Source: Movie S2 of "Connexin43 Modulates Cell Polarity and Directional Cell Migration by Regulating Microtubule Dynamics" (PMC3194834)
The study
The authors compare embryonic fibroblasts from normal mice and from mice lacking the gap junction protein connexin43 (Cx43), and cells expressing altered forms of Cx43, to ask whether Cx43 has a role in cell polarity, cell migration and the microtubule cytoskeleton.

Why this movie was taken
It is one of two single-colour examples of microtubule activity at the cell membrane. The caption says the cell is a Cx43 knockout mouse embryonic fibroblast; the wording of the matching figure legend is less clear about genotype. The cell was transfected with tubulin-GFP (green, labels microtubules), grown on fibronectin-coated glass and filmed live at 37°C by TIRF microscopy, which lights only a thin layer next to the glass. There is a single panel. The file opens with a title card ("Example 2"). Images were captured at 2 per second (0.5 s apart) and play at 20 per second; no clock is printed. Scale bar 5 µm, shown on the title card.

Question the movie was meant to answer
How do microtubules near the cell membrane behave over time, if they change at all?

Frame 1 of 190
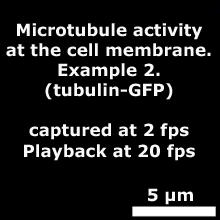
Microtubules in a fibroblast are hollow polymers of α/β-tubulin, usually anchored by their minus ends near the cell centre while their plus ends explore the periphery. In other cells, a plus end grows while GTP-tubulin caps it, shrinks rapidly once the cap is lost (catastrophe), and may regrow (rescue). Proteins at the cortex and at adhesions can capture or stabilise ends that reach the edge, which helps give a migrating cell its front and its directed traffic. Cx43 is a candidate for such a role because its cytoplasmic tail can bind tubulin, as other work has shown. The caption describes this cell as a Cx43 knockout, so its microtubules would meet the membrane without that partner, although the figure legend leaves the genotype less certain.

Tubulin-GFP built into the polymer will report microtubules lying within roughly 100–200 nm of the fibronectin-coated glass, so a filament could fade either by depolymerising or by lifting away. Sampling every 0.5 s is fast enough to follow individual ends. The state of the cell is still unknown: this frame is only the title card, whose 5 µm bar implies a field about 13 µm wide, probably a small part of one cell. No microtubule behaviour can be judged yet.

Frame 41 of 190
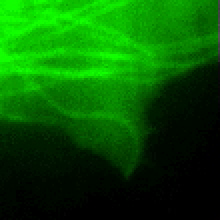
The fibroblast keeps most of its polymerised tubulin in the cell body and sends only a sparse set of microtubules into a pointed protrusion about 4 µm long. In the body, tubulin-GFP marks thick, overlapping tracks, probably several microtubules each, many running roughly parallel to the cell margin rather than ending head-on against it. One thin, fainter track leaves this array, crosses the base of the protrusion and curves along one side toward its tip. It could be a single microtubule or several in line. Such bending is expected when a growing plus end meets the membrane and is deflected along it, but that growth has not been seen here.

The haze between tracks is probably largely unpolymerised tubulin, the pool from which ends grow. The margin curves inward on both sides of the tip, as membrane under tension does between adhesions, so the tip may be anchored to fibronectin. With this first view of the cell, growth, shrinkage and pausing cannot yet be told apart.

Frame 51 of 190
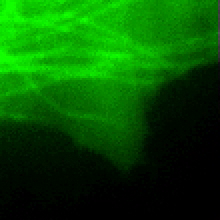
The microtubule in the protrusion has probably undergone catastrophe and lost its distal part within about 5 s. It first stays extended toward the tip while its bend flattens into a straighter diagonal, as a stiff filament would if its distal end slipped or lost its hold on the membrane. Most of the tubulin-GFP line beyond the base of the protrusion then disappears in the last 1–2 s, about 2–3 µm of it, leaving the proximal segment in place. The persisting segment argues against a general loss of focus.

In other cells, plus ends usually shrink at around 0.3–0.5 µm/s. This loss looks faster, so part of the filament may instead have lifted out of the thin illuminated layer. The membrane tip dims and draws back by about 0.5 µm at nearly the same time, which could mean weakened anchorage or tip lifting; one pairing does not show that either caused the other.

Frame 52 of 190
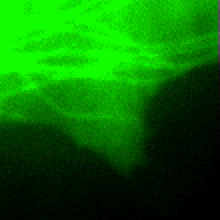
The protrusion's microtubule now lies as a nearly straight line from its bend at the base of the protrusion across to the opposite side membrane, no longer curving into the tip. This fits a stiff filament that has come off the tip and sprung straight. The line reaches about 2 µm further across than it did half a second ago, far more than growth could add (plus ends in other mammalian cells average about 0.1–0.2 µm/s, PMC5962052), so this is existing polymer that had been too faint to follow while it swung, or that settled toward the glass. Measured from the bend it is about 4.3 µm long, some 2 µm shorter than when it still reached the tip 2 s ago, so part of it has been lost.

Tubulin-GFP signal jumps together in thick tracks, unpolymerised haze and even the cell-free area beside the margin. Neither polymerisation nor fresh tubulin synthesis could do that so quickly, and the paper's companion example jumps at the same point in its file, so this is a change in recording or display; brightness cannot be compared with earlier moments. The protrusion tip has not recovered its former reach and stays about 0.3 µm back.

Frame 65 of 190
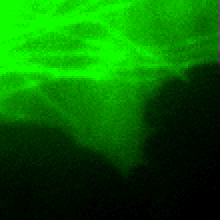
The protrusion's microtubule goes through a catastrophe that can be followed end-on, and is then probably rescued. The end of the line across the protrusion draws back steadily toward the bend, losing about 3 µm between 0.5 and 3 s, at roughly 1.2–1.3 µm/s, while the part behind the end keeps its contrast. Lifting would be expected to fade a length together, so shortening is the better reading, although the rate is well above the averages reported in other cells (about 0.2 µm/s, with wide spread, PMC5962052). Retreat stops about 0.3 µm beyond the bend, and the remaining filament relaxes into a straight diagonal. Over the next 3 s its faint end creeps forward again to perhaps 0.5–0.9 µm beyond the bend. That is an ordinary growth pace, so rescue and regrowth are plausible, though the end is too faint to be certain.

Beyond the other side of the protrusion, a track from the body array reaches the concave margin within about 1.5–3 s, and a membrane spike about 0.3 µm long appears at its end and persists. Plus-end growth pressing on the membrane is plausible, though sliding or local membrane withdrawal could contribute. The protrusion tip holds its position, so losing its microtubule did not make it retract further here.

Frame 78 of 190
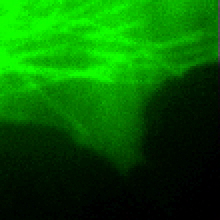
The fibroblast's two peripheral microtubules keep remodelling over these 6.5 s, each in its own way. At the concave margin beside the protrusion, the membrane spike lasts about 2 s more, then flattens by about 3–4.5 s while the track behind it fades. A faint track and a blunt point return at nearly the same place at the end. This pairing strengthens the idea that a microtubule end pushes out the membrane, then shortens or slips back, with a later end following a similar path; it also means that the earlier spike was transient.

In the protrusion, the filament becomes clear for roughly another 1 µm along the side membrane. The rate, about 0.15–0.2 µm/s, suits plus-end growth, perhaps after rescue. However, its distal part brightens as its proximal part dims, so settling toward the glass could contribute. The end stops short of the protrusion tip, which barely moves, so anchorage there probably does not depend on it.

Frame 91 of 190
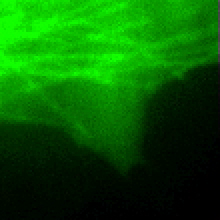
The protrusion's microtubule has probably paused. Its tubulin-GFP line holds the same diagonal, and its end gains no more than about 0.3 µm in 6.5 s, whereas the earlier apparent rate would have added about 1 µm. The proximal part, dim before, can be followed for much of this interval, so that dimming was probably the filament shifting in height rather than losing polymer. Contact with the side membrane could be stalling the end, though no cortical capture is visible.

At the concave margin, the blunt point that had just re-formed persists and becomes slightly sharper, with tubulin signal concentrated behind it at the end. This second contact outlasts the first pause in the spike, consistent with a microtubule end pressing or being held there.

In the cell body, the gap between two thick tracks gradually fills as the track nearest the protrusion becomes less continuous. Microtubules probably slide sideways, or new ones grow through the gap; dense overlap hides which. The protrusion tip stays put.

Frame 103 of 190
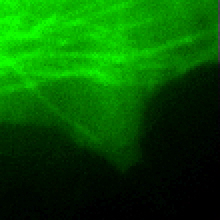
The microtubule contact at the concave margin ends, probably by release or catastrophe. For about 2 s a bright tubulin-GFP spot still fills the membrane point, and a diagonal from the body array runs toward it. The spot then fades where it stands and the point flattens into a smooth curve within about 1 s. The diagonal is left ending some 1–1.5 µm short of the membrane, stays there for about 2 s, and is lost in its turn at about 5 s. No end is seen travelling back from the membrane, so a stepwise shortening, a slip of the end, or lifting from the glass all remain possible. The point and the tubulin spot disappear together, which strengthens the link between them and shows that this second contact was temporary, though it lasted about 9 s.

A brighter track running roughly parallel to this margin becomes continuous afterwards, though dense overlap hides whether it grew or settled toward the glass. Nearer the corner with the protrusion, another tubulin-GFP spot beside the membrane stays in place, so this release was local.

In the protrusion, the filament gains about 0.4–0.5 µm along the side membrane, so its pause has probably given way to slow growth. The protrusion tip hardly moves.

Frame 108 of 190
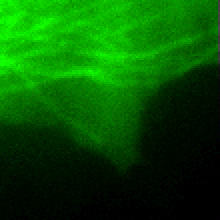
Neither peripheral microtubule makes a clear switch in these 2.5 s. In the protrusion, the filament keeps its diagonal and its end stays at nearly the same place along the side membrane. The slow growth suggested before has therefore probably paused again, or was too small to be sure of. Its proximal part dims only at the very end, without the end pulling back, so this is not good evidence of catastrophe.

At the concave margin, the membrane stays smooth and no microtubule end returns to push out a point, so there is no sign yet of rescue back to that contact site. A thin track close to this margin and parallel to it becomes somewhat easier to follow over a few micrometres. That length is too great for plus-end growth in this time, so existing polymer probably settled toward the glass or slid sideways. The protrusion tip holds its position, consistent with an anchorage that does not follow these microtubule changes.

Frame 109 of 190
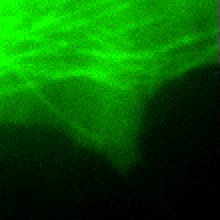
The protrusion's microtubule is still intact and probably paused, with no clear growth, shrinkage or catastrophe in this half second. Its proximal part, which had just dimmed, can again be traced as a thin tubulin-GFP line from the bend at the base of the protrusion to the brighter stretch along the side membrane. Several micrometres could not repolymerise in 0.5 s, so that dimming came from a small change in the filament's height or in illumination, not from loss of polymer.

Tracks and unpolymerised haze in the cell body brighten together, most strongly on the side away from the concave margin. This is more likely a change in illumination depth or display than new polymer, so it also limits what can be read from the recovered line. Any gain at the filament's distal end is too small to separate from this brightening. The concave margin stays smooth and the protrusion tip holds its place, so there is still no sign of a microtubule end returning to press on that membrane.

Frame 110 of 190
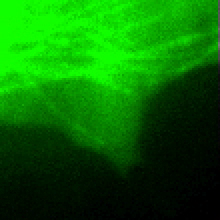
The fibroblast shows no clear microtubule switch in this half second. Tubulin-GFP rises at once in the body tracks, the unpolymerised haze and the protrusion, far faster than polymerisation could manage, so this is another step in illumination or display, continuing the one just before. The densest tracks now saturate and merge, which hides any sliding or growth among them.

In the protrusion, the microtubule's distal stretch keeps its place along the side membrane, so it is probably still paused. Its proximal part is again hard to follow against the brighter haze; with the distal part intact, loss of contrast or a change in height is likelier than depolymerisation.

The body track that slants toward the base of the protrusion now ends in a small bright spot perhaps 0.3 µm further on, too little to call growth against this brightening. The concave margin stays smooth and the protrusion tip holds, so no end has visibly re-engaged the membrane.

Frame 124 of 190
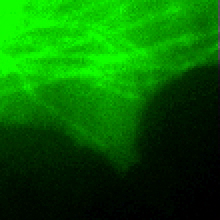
A microtubule from the cell body is probably growing toward the membrane where the protrusion's side meets the concave margin. The track that had gained a small bright end extends about another 0.5 µm in the first 2–3 s, roughly 0.2 µm/s. That is plausible for a plus end and strengthens the earlier hint of growth, although sliding could look the same. It then nearly stops close to the edge without pushing out a spike, so slowing near the membrane is likely, but capture there is unproven.

The protrusion's microtubule stays along its side membrane and gains at most about 0.3 µm over 7 s, consistent with a pause or very slow growth. Its proximal part is traceable again, confirming that it had not depolymerised.

Deeper in the body, a diagonal track becomes distinct as the surrounding signal falls, so reduced saturation may have revealed existing polymer. The protrusion tip holds, again independent of these ends.

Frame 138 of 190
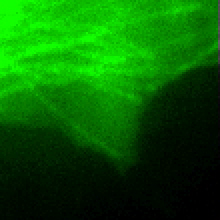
The protrusion's microtubule has probably left its pause and resumed growth toward the tip. Its tubulin-GFP line gains about 0.8–1 µm along the side membrane over 7 s, roughly 0.12–0.15 µm/s, a typical plus-end pace. The proximal part stays traceable on the same diagonal, so settling alone is a weaker explanation than before. The end now lies within about 1 µm of the protrusion tip, which still does not advance, so growth here is not pushing it out.

The body microtubule that slowed near the base of the protrusion gains no more than about 0.2 µm and makes no spike, as expected of a stalled or held end.

Along the concave margin, a track running parallel to the membrane becomes sharper and reaches farther toward that base. It could be growing guided by the edge, or settling toward the glass.

In the cell body, patchy segments align into a longer diagonal track, probably by sliding or bending of existing microtubules, though growth is hidden by overlap.

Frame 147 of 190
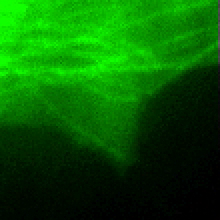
The fibroblast's body microtubules are probably being bent and shifted sideways faster than they could grow. A tubulin-GFP track crossing above the base of the protrusion shows faintly within about 0.5 s and is continuous to the concave margin by about 3 s. That is some 4-5 µm, far too much for plus-end growth, so existing polymer probably slid or settled toward the glass. The long diagonal track that had just aligned breaks up into segments nearly parallel to it, so that alignment was brief. Motor or actin-flow forces could do this, but neither is labelled.

The microtubule stalled at the corner of the protrusion and concave margin keeps its end in place while its shaft bows toward the protrusion in the last 1-2 s. This buckling strengthens the case for a held or blocked end, compressed by growth or by pushing from behind.

The protrusion's microtubule gains no more than about 0.2 µm, so its growth has probably paused. The protrusion tip stays put.

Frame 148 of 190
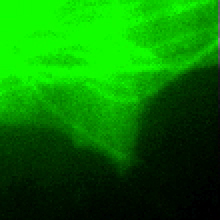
The fibroblast shows no clear microtubule growth, shrinkage or catastrophe in this half second. Tubulin-GFP brightens at once in the body tracks, the unpolymerised haze, the protrusion and, faintly, the cell-free area, so this is another step in illumination or display rather than new polymer. The dense body array now saturates, so the sideways shifting just seen there can no longer be followed.

The microtubule held at the corner of the protrusion and concave margin keeps both its bow and its end position to within about 0.2 µm, and its curve is now easier to trace from the body array to the membrane. The bend is therefore not a one-frame flicker, which modestly supports a blocked or held end, though compression itself is still inferred.

The protrusion's microtubule keeps its course and its end does not measurably advance, so it is probably still paused. A slight shoulder on the membrane beside it stands out more, but brightening could have revealed existing thin cytoplasm. The protrusion tip holds.

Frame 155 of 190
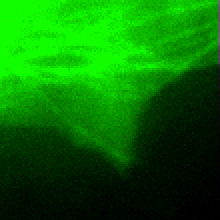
The microtubule at the corner of the protrusion and concave margin stays bowed, with its end at the membrane, for about 3 s, so the hold or block there lasts longer than a flicker. Only in the last half second does its tubulin-GFP line become fainter and start to straighten. Signal is still found at the corner, so the bow may be relaxing without the end having let go; neither release nor catastrophe can be claimed.

The protrusion's microtubule grows a little more. Its end gains about 0.3 µm along the side membrane in the first 1–2 s, bringing it almost to the protrusion tip, and then stops there, as expected of an end that runs out of room. Its proximal part dims only at the end, as it has before without shortening. The protrusion tip stays put rather than advancing, so the arriving end does not push it out.

In the body, tracks separate again as the surrounding signal falls, so reduced saturation, rather than new polymer, probably reveals them.

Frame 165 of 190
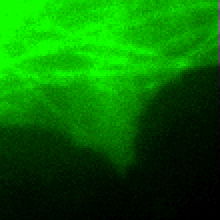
Both microtubules reaching into the protrusion region probably shorten during these 5 s, so their positions at the membrane were temporary. The protrusion's microtubule, which had just reached the tip, loses its distal tubulin-GFP line, close to 3 µm between the side shoulder and the tip, within roughly 1.5 s. Its proximal diagonal stays traceable, so this is a selective loss. Catastrophe is plausible, but the line thins in its middle while signal remains near the tip, and the pace exceeds the earlier end-on retreat of this filament, so lifting or breakage may contribute. The tip holds, again arguing that its anchorage does not depend on this filament.

The microtubule at the corner becomes straight by about 1 s with its end still at the corner, so the bow relaxed before the end let go. It stays there until about 3 s. Its last 1–1.4 µm then disappears within about 1 s, leaving a stub of about 1.5 µm that holds to the end. This step favours catastrophe followed by a pause, though haze blurs the end.

Along the concave margin, a parallel track stays near the membrane, and short bright segments appear at the end without a spike.

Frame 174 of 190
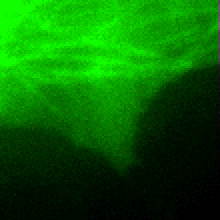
The microtubule that had let go near the corner loses its remaining stub and is not rescued here. The last 1–1.5 µm of tubulin-GFP below the thick body track is gone within the first half second. That is faster than its previous step and no intermediate end position is seen, so the final loss could be shortening back into the dense array, where overlap hides the end, or the stub lifting from the glass. No regrowth follows over the rest of the 4.5 s, which makes a brief lift the weaker choice.

The protrusion's microtubule keeps only its faint proximal diagonal. Its distal part does not return, so shortening becomes somewhat likelier than a brief lift from the glass. The protrusion tip holds although no filament can be traced to it.

In the body, the track arched over a lens-shaped gap flattens, narrowing the gap, while a thinner gap opens above it within 2–3 s. Existing microtubules are probably sliding or unbending, with the driving force unseen.

Short segments along the concave margin come and go without a spike, so stable capture there is not supported.

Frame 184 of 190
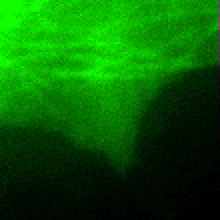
The fibroblast shows no clear rescue of either lost microtubule during these 5 s. In the protrusion, the proximal diagonal fades over the first 1.5–2.5 s, is traceable again toward the side shoulder by about 3.5–4 s, then blurs once more. The filament has therefore probably persisted while shifting in height or contrast. No tubulin-GFP line returns beyond the shoulder, now about 13 s after that part disappeared, which favours real shortening over a brief lift. The protrusion tip still holds.

No microtubule re-forms toward the corner. Just above it, short segments give way to a nearly straight track running to the concave margin, about 4 µm long and continuous by 3.5–4 s. Plus-end growth could not build that so fast, so existing filaments probably slid into line or settled toward the glass. The track weakens by the end and pushes out no spike, giving no evidence of stable capture.

In the body, the tracks around the lens-shaped gap lose definition, but overlap hides whether polymer moved or was lost.

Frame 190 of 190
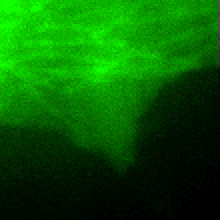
The fibroblast ends the movie without a visible rescue in the protrusion: no tubulin-GFP line returns toward the tip, about 16 s after the distal part vanished, and the tip still holds.

At the base of the protrusion, body microtubules probably bend and shift in height faster than they could grow or shrink. The lowest track loses about 2–3 µm within 1 s. About 1 s later, a hooked filament about 2 µm long shows for a single time point, then is largely gone. It could be a buckled microtubule briefly touching the illuminated layer, perhaps part of the lost track, but its identity is uncertain.

Tracks meeting the concave margin stay visible for about 2 s and then blur, without a spike, so the contact again gives no evidence of stable capture.

Overall, microtubules here grow, pause, shorten and bend locally, with temporary membrane contacts. With no control cell in this movie, none of this can be attributed to loss of Cx43.

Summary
Microtubules exchange tubulin with an unpolymerised pool, and plus ends meeting the membrane may stall, bend or shrink. In this fibroblast, dense body tracks send a few microtubules into a pointed protrusion and toward the neighbouring concave margin. Times count from the file start, title card included, at 0.5 s per frame.

The protrusion's microtubule shows a full cycle. It comes off the tip at about 24–26 s, springs straight, and its end retreats to the base by about 29 s at roughly 1.2 µm/s: a catastrophe. It is then probably rescued and regrows about 4 µm along the side membrane by about 76 s, with slow stretches, averaging near 0.1 µm/s. It reaches the tip, and its distal part vanishes at about 78–79 s without visible rescue. At the concave margin, a microtubule end twice accompanies a membrane point (about 28–36 s and 39–48 s). Another microtubule reaches the protrusion's corner around 59 s, stalls, bows from about 73 to 77 s, straightens, and is lost in steps between about 81 and 83 s. Body tracks probably slide, bend or change height throughout. The protrusion tip draws back by 0.3–0.5 µm as its filament leaves, then holds.

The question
The movie largely answers it for this one cell region. Microtubules near the membrane change within seconds: they grow, pause, bend and shorten, and their contacts are temporary. Frames 48–58 show the protrusion filament's catastrophe, frames 60–152 its regrowth, and frames 155–158 its second loss. Frames 55–97 show a point coming and going at the concave margin; frames 110–166 show an end stalling, bowing and disappearing.

Progressive end movements are the strongest evidence for growth and shrinkage. The regrowth pace matches the 0.09 ± 0.03 µm/s measured near the margin of other fibroblasts, where catastrophe and rescue are also frequent (PMC4962100). The losses after frame 155 are sudden and could include lifting out of the TIRF layer. Brightness steps and dense overlap limit certainty; the companion example steps at the same frames, so these are recording or display effects, and the two examples may even come from one recording. Contacts lasted seconds to about 20 s, and no stable capture was demonstrated. One cell of uncertain genotype, without a control, cannot show what Cx43 does.

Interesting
1. A small membrane point at the concave margin appears and flattens with a microtubule end, twice at nearly the same place. The end may push the membrane, or local retraction may expose it. The pairing is fairly sure, the cause is not. Image membrane, actin and the plus-end marker EB3 together, then stop growth with low-dose nocodazole.

2. The microtubule at the corner bows for about 4 s while its end stays put, straightens with the end still there, and is lost a few seconds later. The bow is fairly sure; compression against a hold, and any effect on catastrophe, are guesses, since the bow had relaxed first. Track EB3 with labelled CLASP or adhesion proteins, and compare catastrophe rates in bowed and straight microtubules.

3. The protrusion tip draws back as its microtubule leaves, but then holds through that filament's return and second loss, though its side facing the concave margin moves inward by perhaps 0.3 µm between frames 78 and 190. Adhesion or actin may maintain the tip while tension narrows it. Tip persistence is fairly sure, the mechanism speculative. Label paxillin and actin, and inhibit myosin II or depolymerise microtubules.

